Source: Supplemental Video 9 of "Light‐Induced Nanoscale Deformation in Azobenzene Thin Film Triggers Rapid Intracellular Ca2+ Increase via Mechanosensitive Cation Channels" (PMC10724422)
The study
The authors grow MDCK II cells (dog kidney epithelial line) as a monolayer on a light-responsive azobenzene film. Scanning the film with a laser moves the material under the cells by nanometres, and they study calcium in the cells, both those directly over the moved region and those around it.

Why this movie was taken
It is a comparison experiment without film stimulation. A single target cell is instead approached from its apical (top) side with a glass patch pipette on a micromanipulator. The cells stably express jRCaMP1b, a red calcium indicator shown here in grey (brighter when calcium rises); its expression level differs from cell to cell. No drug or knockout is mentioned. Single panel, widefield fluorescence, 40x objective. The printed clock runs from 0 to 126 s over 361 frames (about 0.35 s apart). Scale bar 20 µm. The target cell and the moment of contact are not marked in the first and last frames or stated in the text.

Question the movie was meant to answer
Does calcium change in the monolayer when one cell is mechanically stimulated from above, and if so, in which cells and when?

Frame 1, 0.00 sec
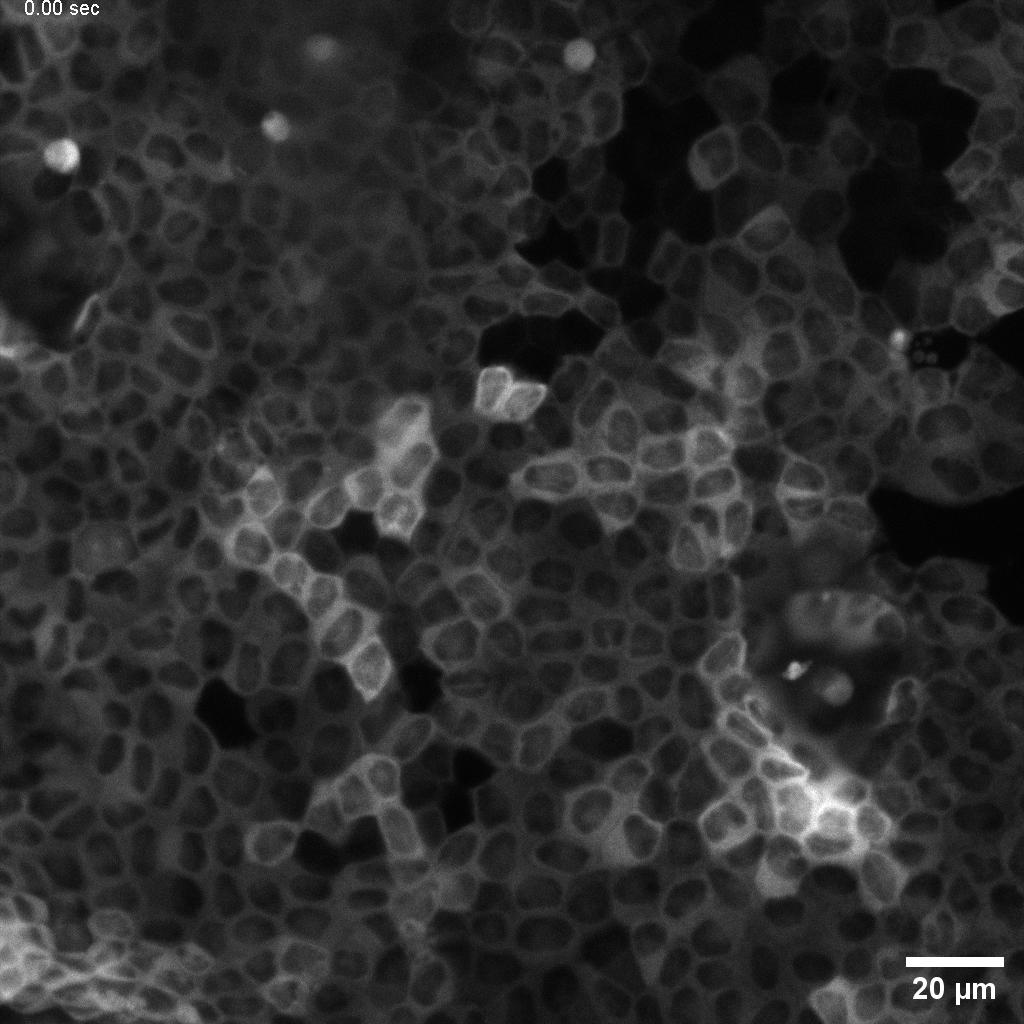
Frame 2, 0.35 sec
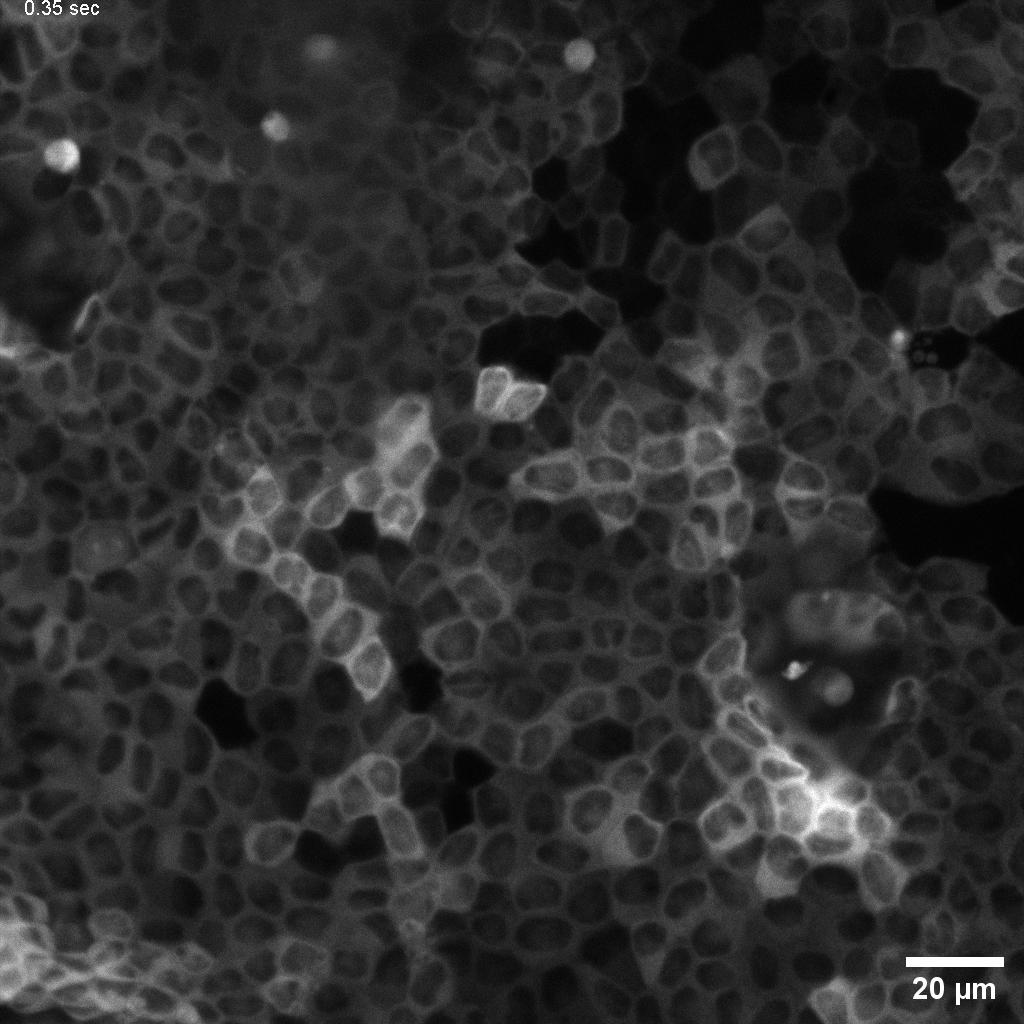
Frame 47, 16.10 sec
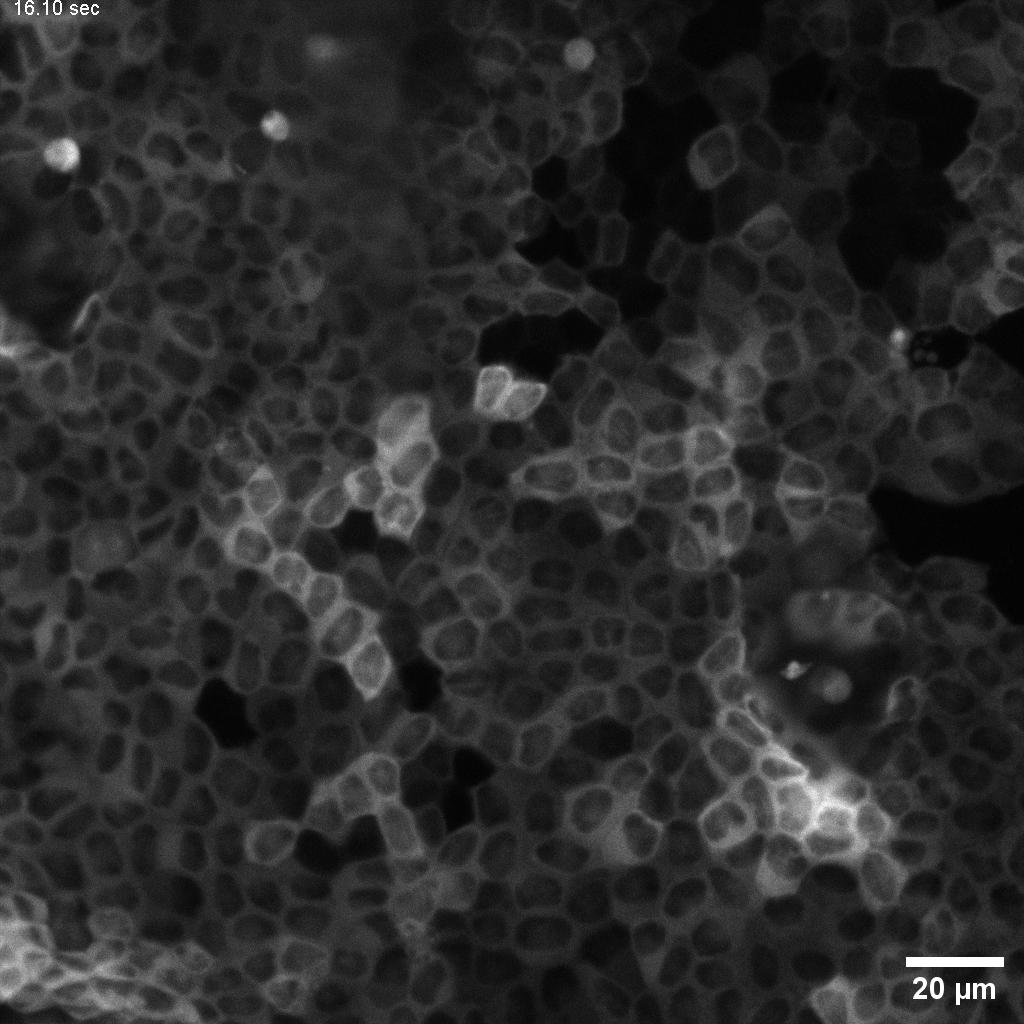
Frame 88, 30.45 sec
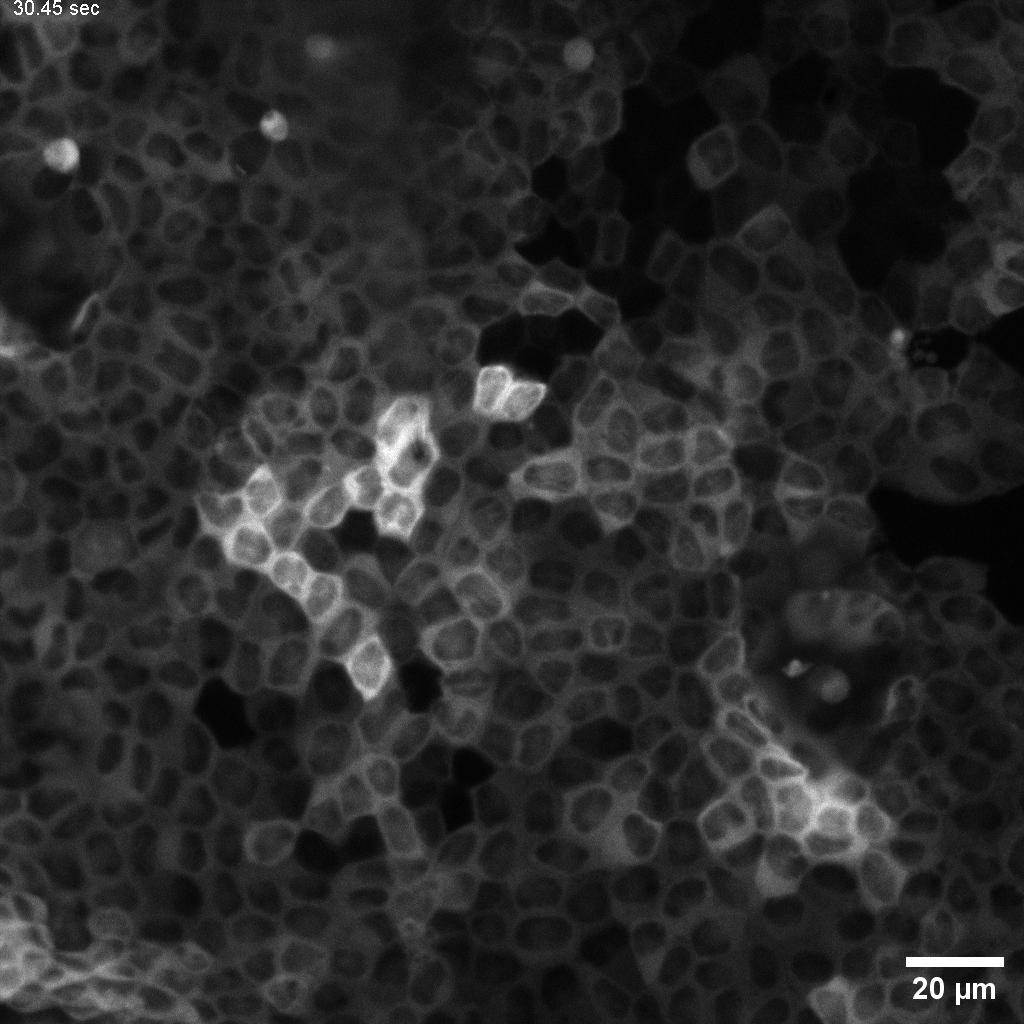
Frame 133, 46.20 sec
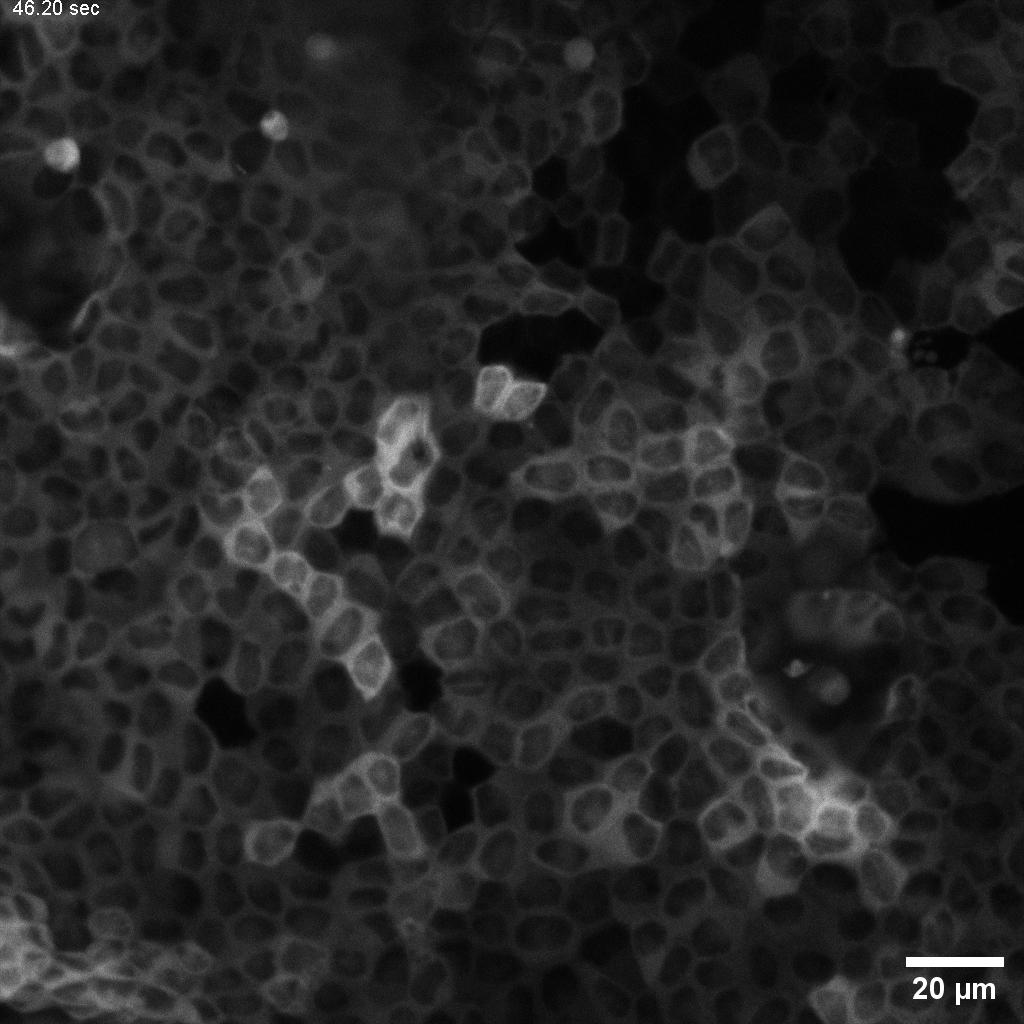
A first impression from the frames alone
Calcium stays confined to the target for about 2.4 s, then escapes quickly. In the frames the target is bright by 23.1 s and still flares alone at 25.20 s, with a sharp boundary to the cells that share its walls. Those cells rise at about 25.5 s, and by 28.70 s the response is tens of micrometres away. The signal therefore spends as long crossing the first cell border as it then spends crossing several cell widths. From established knowledge, a small molecule such as ATP diffuses one cell width in well under a second, so diffusion time alone does not explain the pause. Inference: the pause is either delayed messenger release from the target (for example, release that needs calcium to rise first) or a P2Y-IP3 latency of a few seconds in every receiver. A shared latency would also make the true transit of the later front faster than its apparent speed. Passive calcium leak through gap junctions is less natural here, because touching cells should begin to brighten gradually as soon as the target does.

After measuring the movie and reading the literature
Calcium pauses in touched cell before spreading
In one filmed contact, calcium rose in the dented kidney cell about six to eight movie frames before it rose in five measured bordering cells, four of which stayed nearly flat in between; what causes the pause was not tested.

The movie shows one cell in a kidney sheet dented from above, once. The dent appears at frames 65-66, and calcium in that cell is half-way up at frame 67.6. All five bordering cells I measured rise later, half-way at frames 73.8 to 76.1, a lag of 6.2 to 8.4 frames. In four of the five, any early rise is below 2% of the later peak; the fifth carries a steady 5% offset that does not climb. Flatness is not perfect: both bright flat cells have small positive means, one about four standard errors above zero, and the paper's mean neighbour trace shows a small early step. Glare or overlapping regions could explain these, but I have not shown it. A 5% leak added to one trace was readily detected.

So the pause is real in frames. In seconds it is 2.2-2.9 on the printed clock, near the first reader's 2.4, but 0.9-1.3 on the paper's own axis. Methods favours the clock.

The cause is untested. A large passive leak through junctions is unlikely; 1-2% is not excluded. One cell 163 pixels away rises with the bordering cells and three frames before two nearer ones, which suits an outside messenger better than strict cell-to-cell relay. But it is one cell, and I did not time every route to it. My own test of the favoured account, diffusion plus one shared receiver latency, failed: it started the wave after the first neighbours had risen. Latency would have to vary between cells. I keep messenger plus receiver latency as the leading idea at about 50%, by analogy with wounded MDCK and touched osteoblasts, and against lens epithelium, where apyrase did nothing. Late release and threshold junctional signalling remain open at about 20% each. The first reader's argument is thus partly supported: it is right to doubt a simple leak, but the movie cannot choose between release and latency, and a faster true transit was not shown.

Fig. S6 already plots the lag; I found no comment on it in the passages read. The nearest paper, PMC5769656, reports neighbour calcium after glass-needle wounding of MDCK. What is left as new is one careful timing of one contact. The two other movies opened are basal and too slow to test it. Repeated contacts with a verified clock, an ATP puff, apyrase and a junction blocker would decide.

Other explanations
1) Delayed messenger release from the target, about 20%. FOR: abrupt start around frames 74-76; not separable from latency here. AGAINST: in osteoblasts, interventions promoting vesicular release reduced ATP release.
2) Threshold IP3 transfer through gap junctions, or cell-to-cell relay, about 20%. FOR: a threshold gives a pause; the source paper favours gap junctions for basal stimulation; an endothelial abstract reports a carbenoxolone-sensitive first ring. AGAINST: 1 distant cell rises level with bordering cells and ahead of 2 nearer ones, as a separate bright patch in the frame-76 difference image. I did not time every cell on every path to it, so a relay route is not excluded.
3) Passive calcium leak as the driver of the neighbour rise, about 5%. AGAINST: 4 of 5 bordering cells below 2% of peak; 5% control detected in 1 cell. FOR: tiny positive means in both bright cells, and the early step in Fig. S6B. A leak of 1-2% is not excluded.
4) A second mechanical event near 25.4 s, about 3%. AGAINST: pit position and area constant. Axial movement or pipette outflow cannot be seen.
5) Imaging artefact making the lag, under 2%; the seconds are still uncertain by about 2.3-fold.
6) Target lysis: not supported; it keeps 0.33 of baseline at the end, against 0.31-0.33 in four other cells. A small resealed wound is possible.

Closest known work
Nearest: PMC5769656 (opened). MDCK wounded by glass needle; neighbour calcium within 0-30 s, from stores, attributed to ATP/P2Y. Same line and a similar stimulus. Left as new: only a frame-by-frame target-to-border lag with a bound on pre-rise, for one contact; the passages read do not give that, and its figure was not seen.
PMC6205812 (opened): micropipette on osteoblasts, delayed secondary P2-dependent calcium, ATP release measured first. Same kind of delay, different cells.
PMC5640625 (opened): astrocytes, gap junctions near and ATP far.
PMC8143283 (opened): lens epithelium, micropipette touch, response time grows with distance, apyrase without effect.
PMC13738708 (opened, abstract-length text only): single-cell injury, carbenoxolone-sensitive first ring, ATP beyond.
PMC1559610, PMC2857883, PMC4686426, PMC7029045 (opened for passages): wave mechanisms; no comparable pause found.

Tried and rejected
Watershed merged bright cells, so bordering cells were placed by hand and not fully enumerated. Diffusion fits with fixed D (300 µm²/s) and one shared latency failed on the movie clock. On the 0.15 s axis they gave latencies of 1.85-2.07 s, again longer than the observed lag of 0.9-1.3 s. Linear, quadratic and power-law fronts had the same rms, about 3.7 frames, so no wave law is claimed. An early climb at (372,450), 0.07-0.15 before frame 73, sits on the edge of the bright upper cell; the interior region 'left dim103' is flat, so I set it aside as edge movement or pipette shadow, which is unproven. No complete timing of cells between target and the overtaking cell was made.

